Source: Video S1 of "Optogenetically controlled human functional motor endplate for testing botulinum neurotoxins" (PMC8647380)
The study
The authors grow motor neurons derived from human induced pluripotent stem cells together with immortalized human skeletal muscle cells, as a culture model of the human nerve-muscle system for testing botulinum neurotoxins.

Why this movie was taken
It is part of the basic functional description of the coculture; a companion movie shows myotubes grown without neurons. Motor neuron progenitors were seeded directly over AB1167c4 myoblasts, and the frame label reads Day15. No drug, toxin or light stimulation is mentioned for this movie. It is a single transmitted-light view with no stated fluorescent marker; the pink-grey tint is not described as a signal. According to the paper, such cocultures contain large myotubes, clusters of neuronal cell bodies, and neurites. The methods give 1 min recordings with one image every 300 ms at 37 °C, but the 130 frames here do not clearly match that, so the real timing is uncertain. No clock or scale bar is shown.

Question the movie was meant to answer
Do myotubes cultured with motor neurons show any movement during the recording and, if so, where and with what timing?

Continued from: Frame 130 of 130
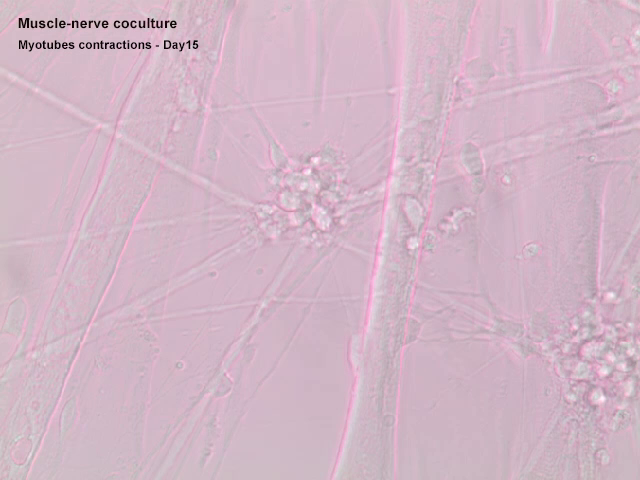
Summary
By day 15, human myoblasts have fused into long myotubes, and motor neurons have clustered and sent bundled neurites across them. The myotubes contract spontaneously and repeatedly. Ten pulls begin near frames 18, 35, 39, 42, 62, 79, 112, 121, 125 and 130, the last cut off by the end of the movie. Each rises in one or two frames. Isolated ones relax within about four to six; within bursts the next pull comes before relaxation is complete.

The outer myotube slides along its length by up to about a fifteenth of its width, and its lower stretch shortens by roughly 2%. The central fibre's lower and upper stretches are pulled apart, while its middle, with the oval cell, swings toward the first cluster, as if a bowed fibre were drawn straight. Neurites lying on the fibres are tugged, and the clusters give slightly. The bare dish does not move, so the whole field is not shifting. Repeated calcium release and sarcomere shortening, followed by reuptake and elastic recoil, is the likely mechanism; the movie shows only its mechanical output.

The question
Yes. The outer myotube moves most and the central myotube clearly; the broad flat fibre moves weakly, mainly at its edge and upper end. They start within about one frame of each other. Onset intervals are about 17, 4, 3, 20, 17, 33, 9, 4 and 5 frames: single twitches mixed with bursts, not a steady beat. The real frame interval is uncertain. If it were the 300 ms of the methods, a twitch would last about 1.5 to 2 s and ten would start in about 39 s.

Synchrony across separate fibres suggests a shared trigger, probably motor neuron firing, but nothing here records it. In the study's companion recordings of other cocultures, repeated movement before the drug stops after tubocurarine or tetrodotoxin, which supports nerve-driven activity. The neuron-free companion movie shows no movement, but its frames repeat exactly for long stretches, so it is weak evidence alone. In human myotubes innervated by rat spinal cord, contractions were absent without neurons and stopped by blocking acetylcholine receptors [PMC7599749].

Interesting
1. The lower stretches of both fibres move about one frame before their middles. Excitation may begin toward that end, or passive tissue may lag behind the pull. Confidence is high for the order, low for the cause. Fast calcium imaging along the fibres would separate them.

2. Contractions cluster at frames 35 to 43 and 121 to 130, and the largest excursion, at 125 and 126, follows a pull that had not fully relaxed. This could be partial summation during neuronal bursts. Confidence is moderate. Recording neuronal spikes with muscle calcium and force would test it.

3. Central and broad flat fibres show fine cross-banding, probably aligned sarcomeres, yet the visible central stretch is pulled lengthwise and the flat fibre's middle barely moves. Uneven activation along a fibre, or unequal strength between segments, could explain this. Confidence is moderate for sarcomeres, low for the cause. Alpha-actinin staining and acetylcholine receptor mapping after strain tracking in the same fibre would help.

